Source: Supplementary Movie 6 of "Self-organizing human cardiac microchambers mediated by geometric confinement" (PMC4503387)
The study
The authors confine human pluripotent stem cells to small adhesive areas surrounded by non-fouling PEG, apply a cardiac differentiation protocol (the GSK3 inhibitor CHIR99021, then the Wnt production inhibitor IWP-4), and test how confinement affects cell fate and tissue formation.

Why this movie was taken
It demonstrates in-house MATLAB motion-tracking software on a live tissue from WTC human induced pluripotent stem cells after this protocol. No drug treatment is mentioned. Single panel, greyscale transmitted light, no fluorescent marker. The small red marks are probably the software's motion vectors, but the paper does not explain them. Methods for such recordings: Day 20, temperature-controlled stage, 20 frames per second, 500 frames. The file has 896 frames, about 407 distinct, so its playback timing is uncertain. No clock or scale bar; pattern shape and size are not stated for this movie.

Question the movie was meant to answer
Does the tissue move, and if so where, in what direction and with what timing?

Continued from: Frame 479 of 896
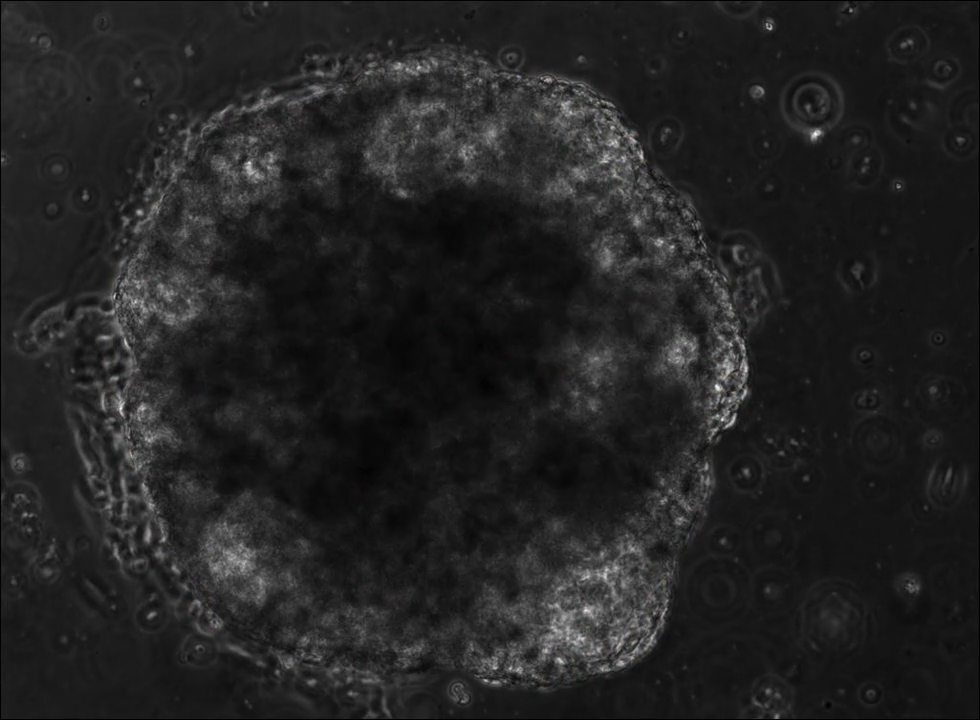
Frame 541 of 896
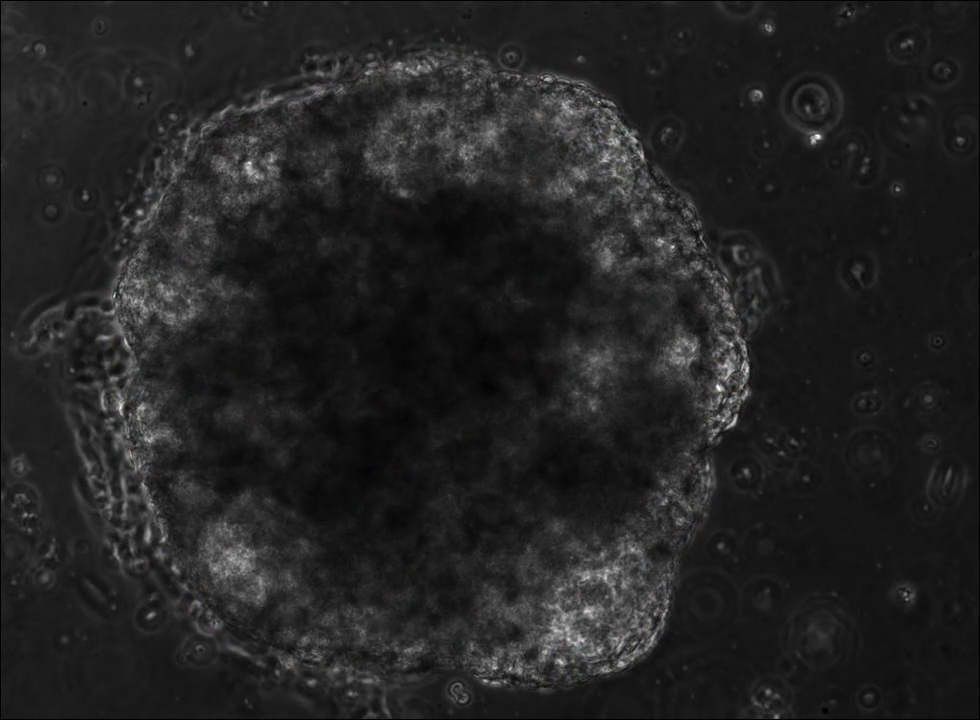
The tissue rests after its fifth beat. Its side lobe and the large lower lobe settle slowly through the last seventh of their stroke, and no motion vectors appear on its body. Particles in the medium shift slightly or drift through focus, but the tissue does not follow them.

This rest has lasted roughly 1 to 1.7 seconds, given the uncertain playback, more than twice the fast part of a beat. Recovery was almost complete well before any new beat, so mechanical relaxation is probably not what limits the rate. If these are cardiomyocytes, the wait more likely reflects slow pacemaker depolarisation. In other stem-cell-derived cardiomyocytes, automaticity is attributed to weak inward-rectifier potassium current together with funny current [PMC6990378], and calcium cycling may contribute. None of these can be seen here.

The absence of a sixth beat so far is still compatible with the earlier spacing, so it gives no evidence that pacemaking has slowed or failed.

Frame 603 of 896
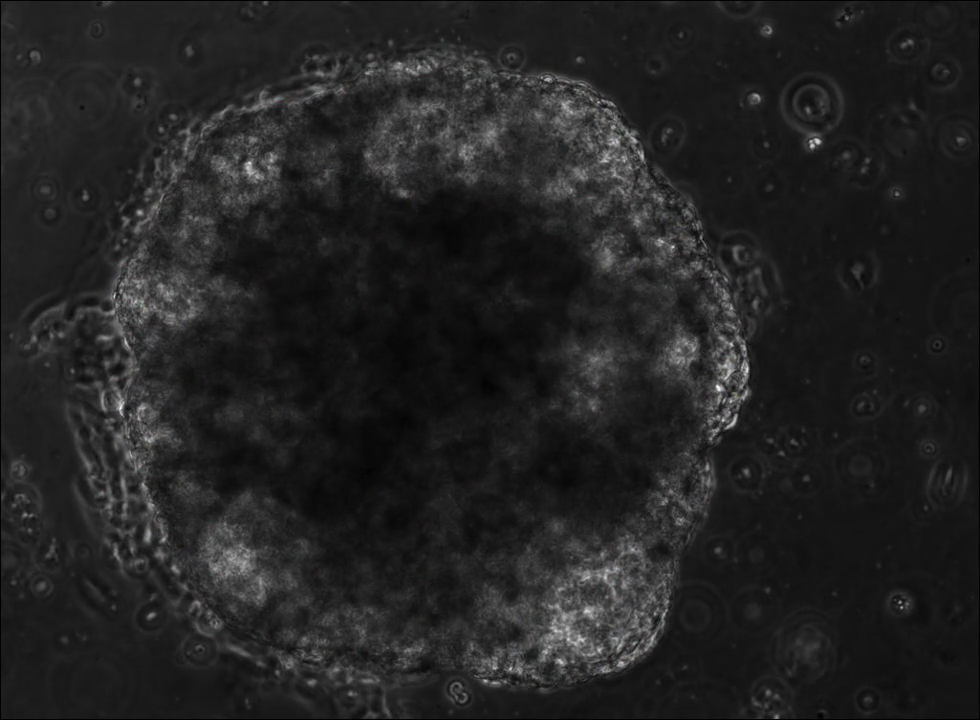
The tissue beats a sixth time and settles back toward rest. Inward vectors spread over much of its body, clearest where the side lobe shortens toward the core. At its peak both lobes are fully drawn in with almost no vectors, and outward vectors follow as the tissue recoils. By the current frame it is within a few per cent of its resting outline. The side lobe's stroke matches the earlier beats, so contraction strength shows no sign of fading.

The fast phase takes roughly 0.4 to 0.7 seconds and starts roughly 1.5 to 2.6 seconds after the fifth beat, given the uncertain playback. That resembles the previous spacing and shows that the last pause was not a failure of pacemaking.

During recoil, vectors also point outward from the upper core toward the adjoining rim, and that rim had been drawn inward during the beat. Together with the slight area loss of the core at peak, this favours contraction beyond the lobed flank over simple pulling, but the dense core offers little texture for reliable tracking. If these are cardiomyocytes, calcium has probably fallen again.

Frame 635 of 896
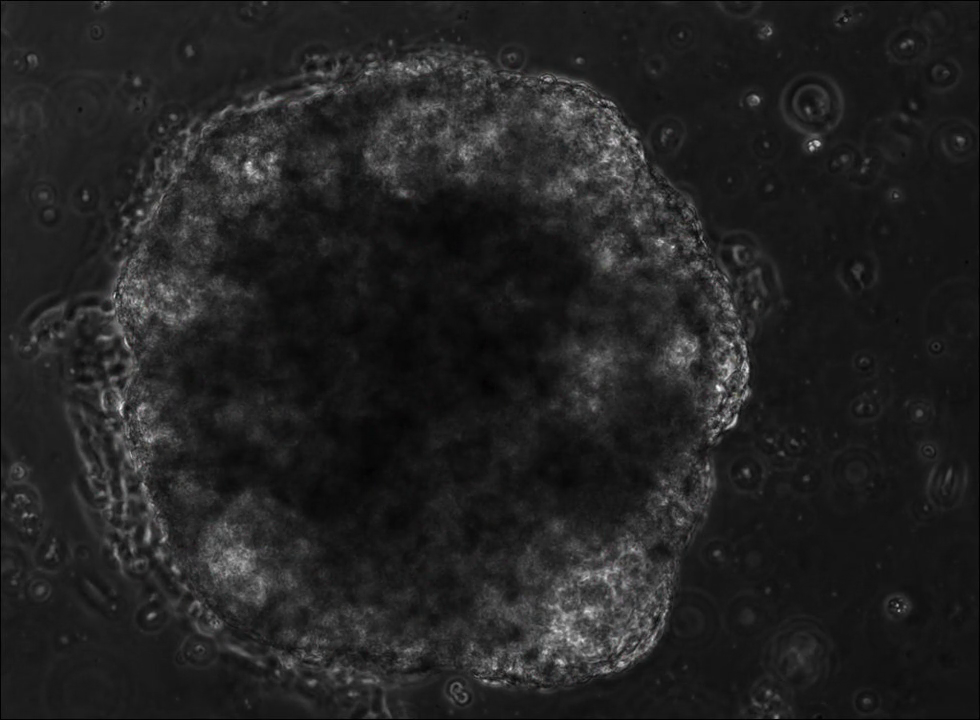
The tissue rests after its sixth beat. The cells along the side-lobe rim, the notch and the large lower lobe keep nearly the same positions through to the current frame, and no coordinated field of motion vectors appears. Loose particles beside the lobed flank creep slightly while the tissue holds still, so this slow drift does not need contraction to drive it.

Only the last few per cent of the side lobe's recoil was still to come at the previous frame, and it finishes too gently to see, leaving no visible residual shortening. If these are cardiomyocytes, their sarcomeres are relaxed at low calcium while pacemaking cells probably depolarise slowly toward threshold; neither process is visible here.

This interval adds roughly 0.5 to 0.9 seconds of quiet, given the uncertain playback, with no early beat or isolated twitch at this sampling. The whole rest is now about as long as the one before, so the next beat is due if the rhythm is steady.

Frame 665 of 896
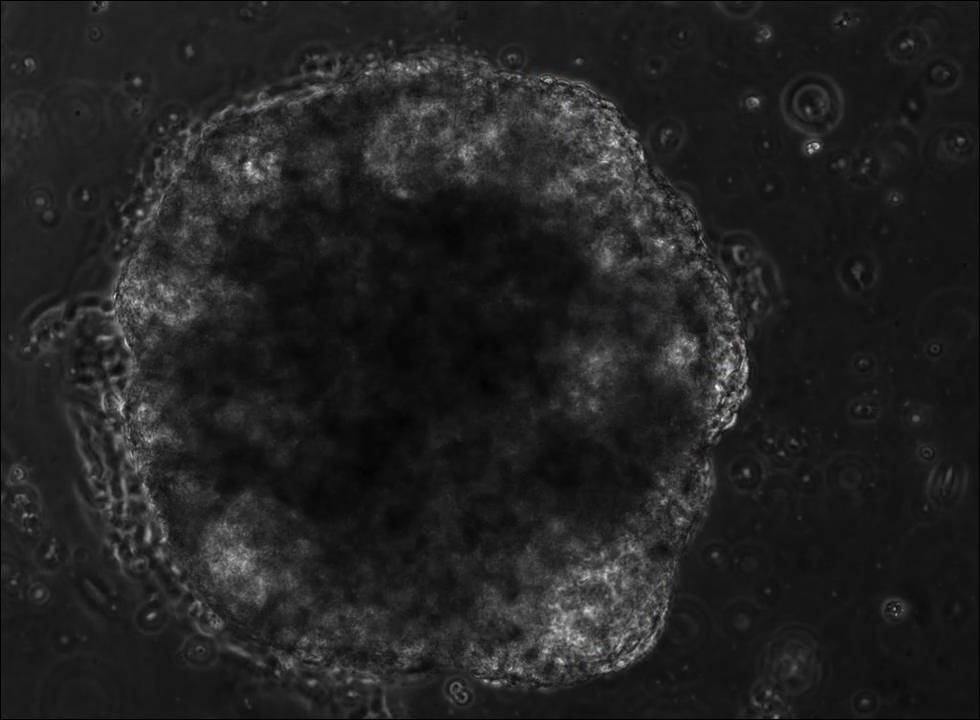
The tissue beats a seventh time and by the current frame only about a tenth of its shortening remains. The side lobe shortens toward the core and the large lower lobe draws up. The lower lobe reaches full shortening about one captured image after the side lobe, and a few vectors persist at its edge when the side lobe has nearly stopped. A similar small lag occurs in the earlier beats, so it is probably a stable effect of local load or slightly later activation. Outward recoil then spreads widely and ends at the side lobe.

The fast phase takes roughly 0.4 to 0.7 seconds, and the beat starts roughly 1.5 to 2.5 seconds after the sixth, given the uncertain playback. Five of the six intervals agree to within about a tenth; the one before the third beat is clearly longer. This fits spontaneous cardiomyocyte pacemaking, which shows beat-to-beat variability in other stem-cell-derived cardiomyocytes [PMC6773847].

Core vectors thin out in strong shortening and late recoil, yet the core's own texture still shifts slightly with each beat. Drawn vector length does not follow the tissue's actual speed from image to image, so the software probably scales or filters vectors, and their absence does not show the core is still.

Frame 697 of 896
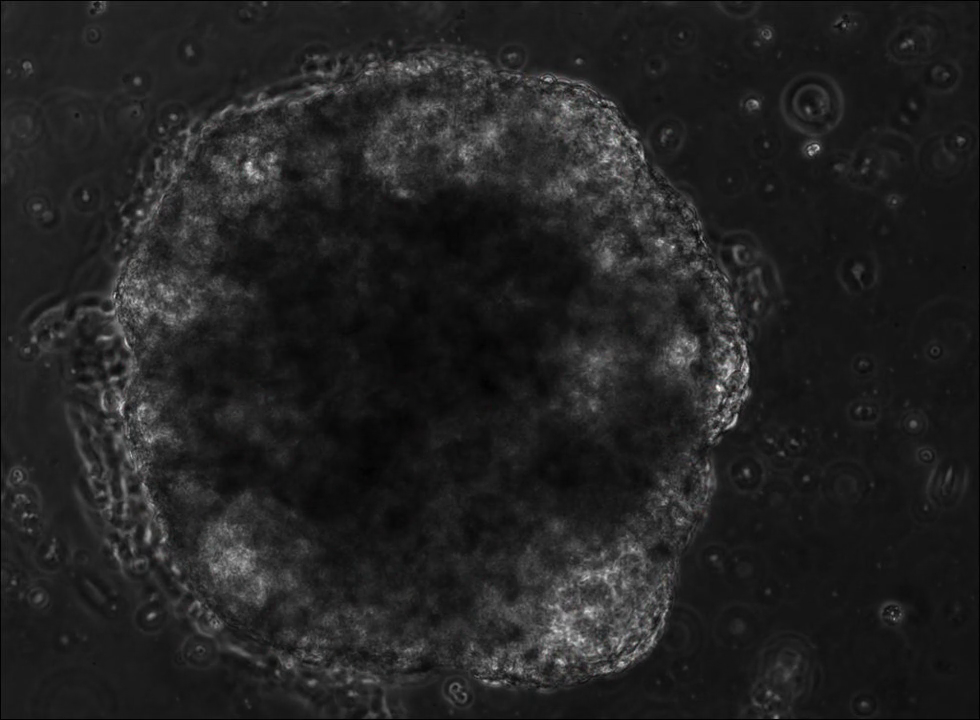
The tissue rests after its seventh beat. The side lobe and the large lower lobe creep outward through about the last tenth of their stroke and are then nearly still by the current frame, with no motion vectors on the tissue body. The round particle beside the lower lobe shifts slightly, but the neighbouring margin does not follow, so this is drift in the medium.

Both lobes settle on the same slow course, so the lower lobe's lag concerns shortening and leaves no lasting difference at rest. If these are cardiomyocytes, calcium is low and the tissue returns to a resting length set by matrix and anchorage while pacemaking cells depolarise toward threshold; none of this is directly visible.

The interval adds roughly 0.5 to 0.9 seconds of quiet, given the uncertain playback. That is shorter than the spacing between any of the seven beats, so the absence of an eighth is expected and does not yet test the rhythm.

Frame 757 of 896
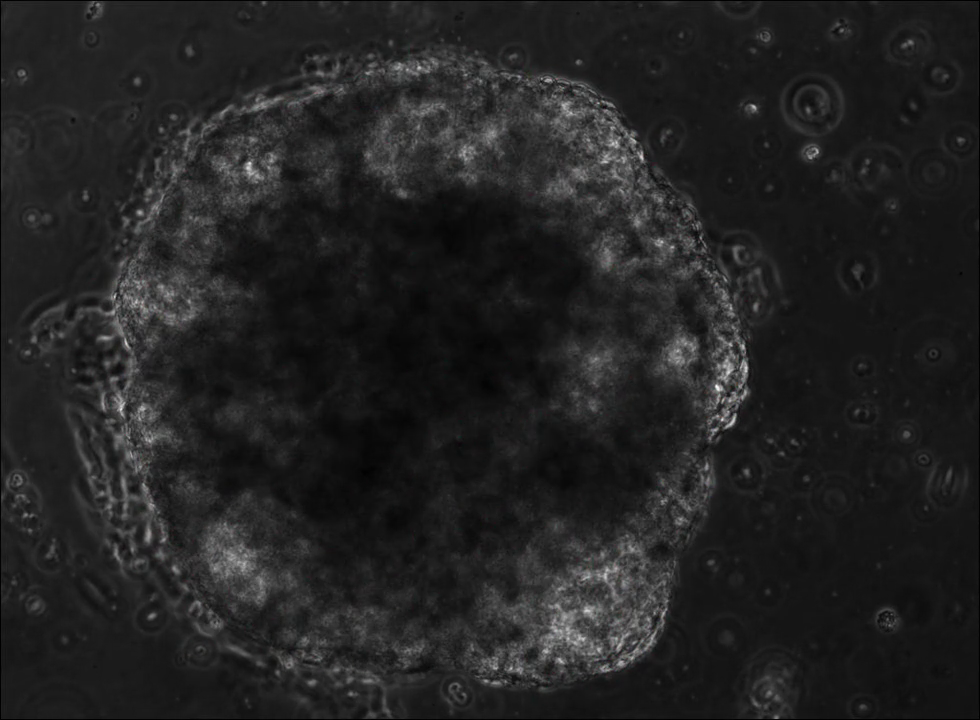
The tissue beats an eighth time and by the current frame only about a seventh of the side lobe's stroke remains. The side lobe first shortens toward the core while the large lower lobe draws up and inward. Both lobes then reverse along nearly the same lines, with outward vectors appearing while their margins are still drawn in. This mirrored path fits elastic recoil of strained matrix and anchored cells once cross-bridges detach. The lower lobe again finishes shortening later: its edge still carries inward vectors when the side lobe has almost stopped, as in the seventh beat.

The fast phase lasts roughly 0.4 to 0.7 seconds, and the beat starts roughly 1.6 to 2.7 seconds after the seventh, given the uncertain playback. This spacing is within the range of the earlier intervals, strengthening the case for sustained spontaneous cardiomyocyte pacemaking with small beat-to-beat variation. Motion cannot show where excitation begins, because all regions start within one captured image, and calcium and voltage remain unseen.

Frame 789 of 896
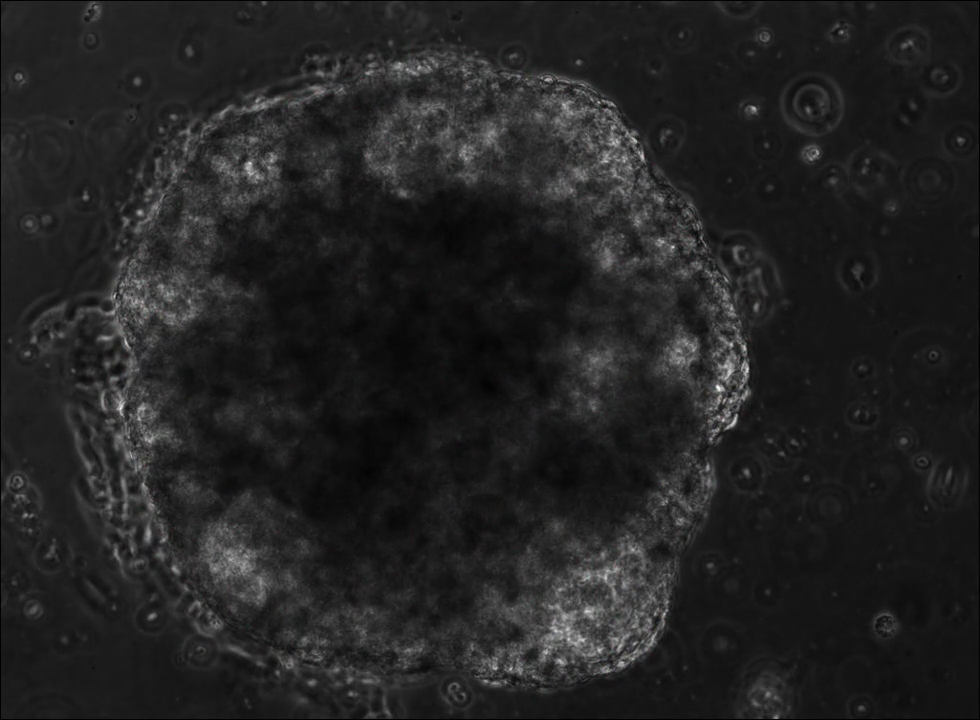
The tissue rests after its eighth beat. The side lobe and the large lower lobe settle outward through the last seventh of their stroke, quickly at first and then barely perceptibly, and no coordinated field of motion vectors appears. The round particle beside the lower lobe and others in the medium drift independently.

Across the beats so far, fast shortening and recoil fill only about a quarter of each cycle, a ratio that does not depend on the uncertain playback speed; a slow settling tail occupies much of the rest. If these are cardiomyocytes, this long diastole leaves time for calcium to be cleared and stores refilled before pacemaking cells reach threshold, though neither process is visible.

This interval adds roughly 0.5 to 0.9 seconds of quiet, given the uncertain playback, shorter than any spacing between beats, so the lack of a ninth beat does not yet test the rhythm.

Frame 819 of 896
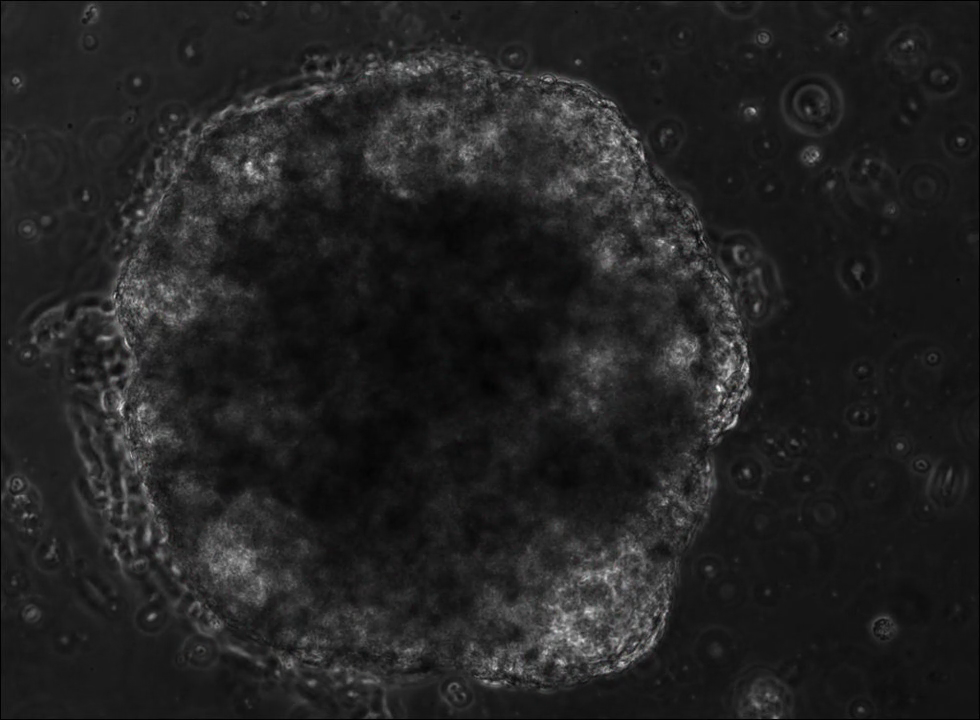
The tissue stays at rest after its eighth beat. Its side lobe, the notch, the large lower lobe and the loose fringe all keep their positions through to the current frame, apart from the last barely measurable settling of the lobes, and no coordinated field of motion vectors appears on its body. The round particle beside the lower lobe and others in the medium continue to creep slightly, but the adjoining margin does not follow.

The quiet has now lasted roughly 1 to 1.7 seconds, given the uncertain playback, with no early or isolated twitch at this sampling. Working forward from the earlier onsets, a steady rhythm would put the ninth beat at about the current frame or shortly after, so its absence is not yet a missed beat. If these are cardiomyocytes, pacemaking cells are probably late in their slow depolarisation while sarcomeres stay relaxed. The tissue shows no mechanical sign of that approach, as expected if shortening begins only after an action potential triggers calcium release.

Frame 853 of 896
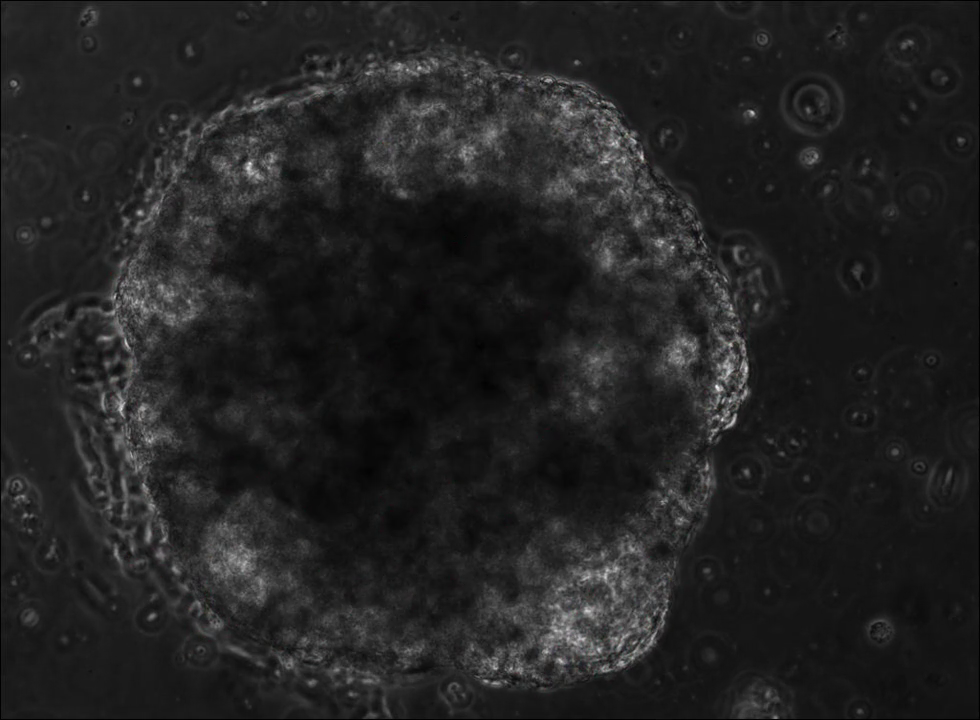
The tissue beats a ninth time, and by the current frame all but roughly a seventh of its shortening has recovered. The fast phase takes roughly 0.4 to 0.7 seconds given the uncertain playback. Onset comes just after the previous frame, about where the earlier spacing predicted it, so spontaneous cardiomyocyte pacemaking gains further support. The stroke is still the same size as in the first beat.

Inward vectors spread first, before the outline has visibly moved, because each set describes the step about to follow. With both lobes drawn in, upward vectors then persist along the lower lobe's edge while the side lobe has almost none. This repeats in beat after beat, so the lower lobe regularly finishes shortening later, through local load or slightly later activation.

The lobes next stay drawn in with no vectors, probably near the balance between cross-bridge force and strained matrix. Outward vectors then cross the core and flank as the tissue recoils. If these are cardiomyocytes, falling calcium has released the cross-bridges; calcium itself remains unseen.

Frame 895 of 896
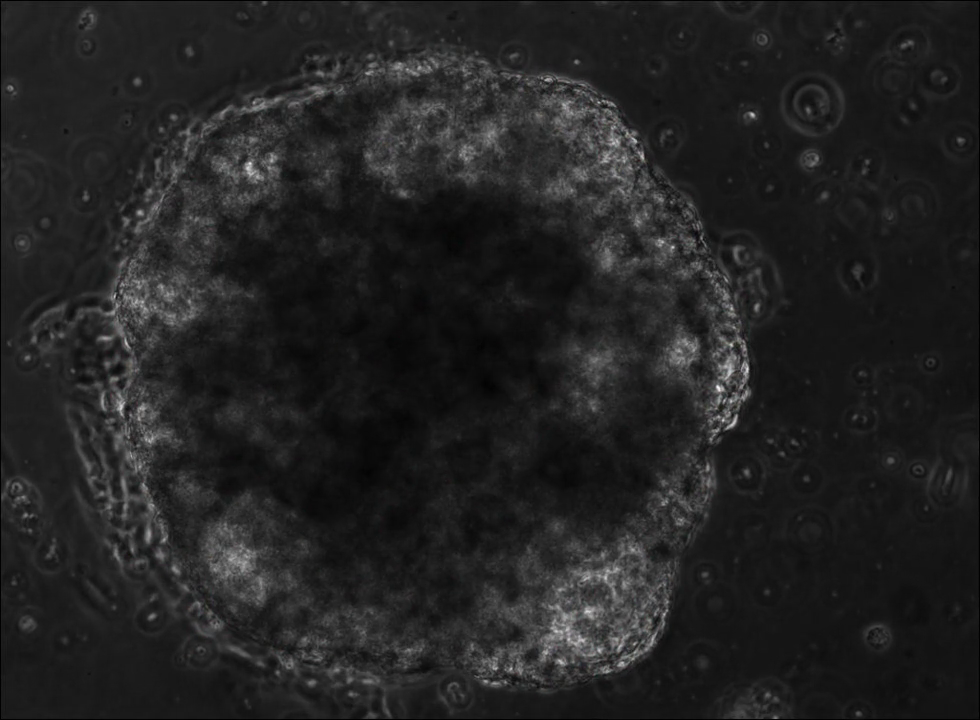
The tissue ends the recording at rest after its ninth beat. The side lobe creeps outward through roughly the last seventh of its stroke, ever more slowly, and the notch and large lower lobe settle with it. No motion vectors appear on the body, the fringe stays put, and particles in the medium drift on their own.

This quiet lasts roughly 0.7 to 1.2 seconds, given the uncertain playback, and ends before a steady rhythm would bring a tenth beat. If these are cardiomyocytes, sarcomeres are relaxed at low calcium while pacemaking cells depolarise.

Across the movie, the tissue contracts nine times with nearly identical strokes and similar spacing, drawing its margins inward, most strongly at the lobed flank, and then recoiling to nearly the same outline without visible detachment or progressive shortening. This strongly suggests spontaneous cardiomyocyte beating. The movie does not show where excitation starts. Less mobile regions, including the core, also shrink slightly in each beat instead of stretching, which favours contraction there too but does not prove it.

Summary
WTC iPSC-derived cells form a thick, compact tissue that contracts nine times. Beats begin near frames 66, 156, 262, 360, 454, 546, 636, 732 and 828, so most are 90 to 98 frames apart and the second-to-third interval is 106. Each beat's fast shortening and recoil fill about a quarter of the cycle. The side lobe's stroke is about 1.3% of the tissue's width and varies by less than about 5% across all nine beats. Recoil is fast at first, then the last seventh or so of the stroke settles slowly over the pause. From frame 5 to frame 895 the outline stays nearly the same, without visible detachment or progressive shortening.

This behaviour strongly suggests cardiomyocytes. In such cells generally, pacemaker depolarisation triggers calcium release, sarcomeres shorten, and calcium removal lets strained matrix recoil. Calcium, voltage and cell identity are not visible here.

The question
The movie clearly shows that the tissue moves, inward from its margins and back. The side lobe pulls toward the core, the shoulder moves nearly as far, the large lower lobe draws up and inward, and the body beside the loose fringe moves less than half as far the opposite way. The attached fringe itself hardly moves.

Timing is answered except for absolute seconds. The file shows one new image about every three frames. If each is a recorded image at 20 per second, beats come about 1.6 seconds apart; if the movie spans the whole 25-second recording, about 2.7 seconds. The longer second interval is probably real, because loose particles keep drifting through it. All regions start within one captured image, so the origin of excitation remains unanswered.

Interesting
The lobed side loses about 3 to 4% of its area at peak, roughly three times as much as elsewhere, yet the core and the far side also shrink by about 1% rather than stretch. A slack region pulled by active neighbours should lengthen, so contraction is probably widespread, with cells or anchorage unevenly distributed. Out-of-plane movement could mimic this. Calcium imaging, troponin and vimentin staining, and local release of attachments would test it.

Some free particles beyond the lobed flank are drawn toward the tissue and return with the beats, including three followed through all nine, while objects fixed to the surface stay put. The beat therefore moves the medium or unseen matrix beyond the tissue; a shift of the whole picture cannot explain it. Tracer beads, with and without a myosin inhibitor, would separate flow from matrix traction.

The large lower lobe finishes shortening about one captured image after the side lobe in every beat. This could be later activation or a higher local load. Because the lag is about one image, its size is uncertain; fast optical mapping with force measurement would tell. In human iPSC cardiomyocyte sheets, motion onset does not follow the path of excitation [PMC7511828], so the lag alone does not show conduction.

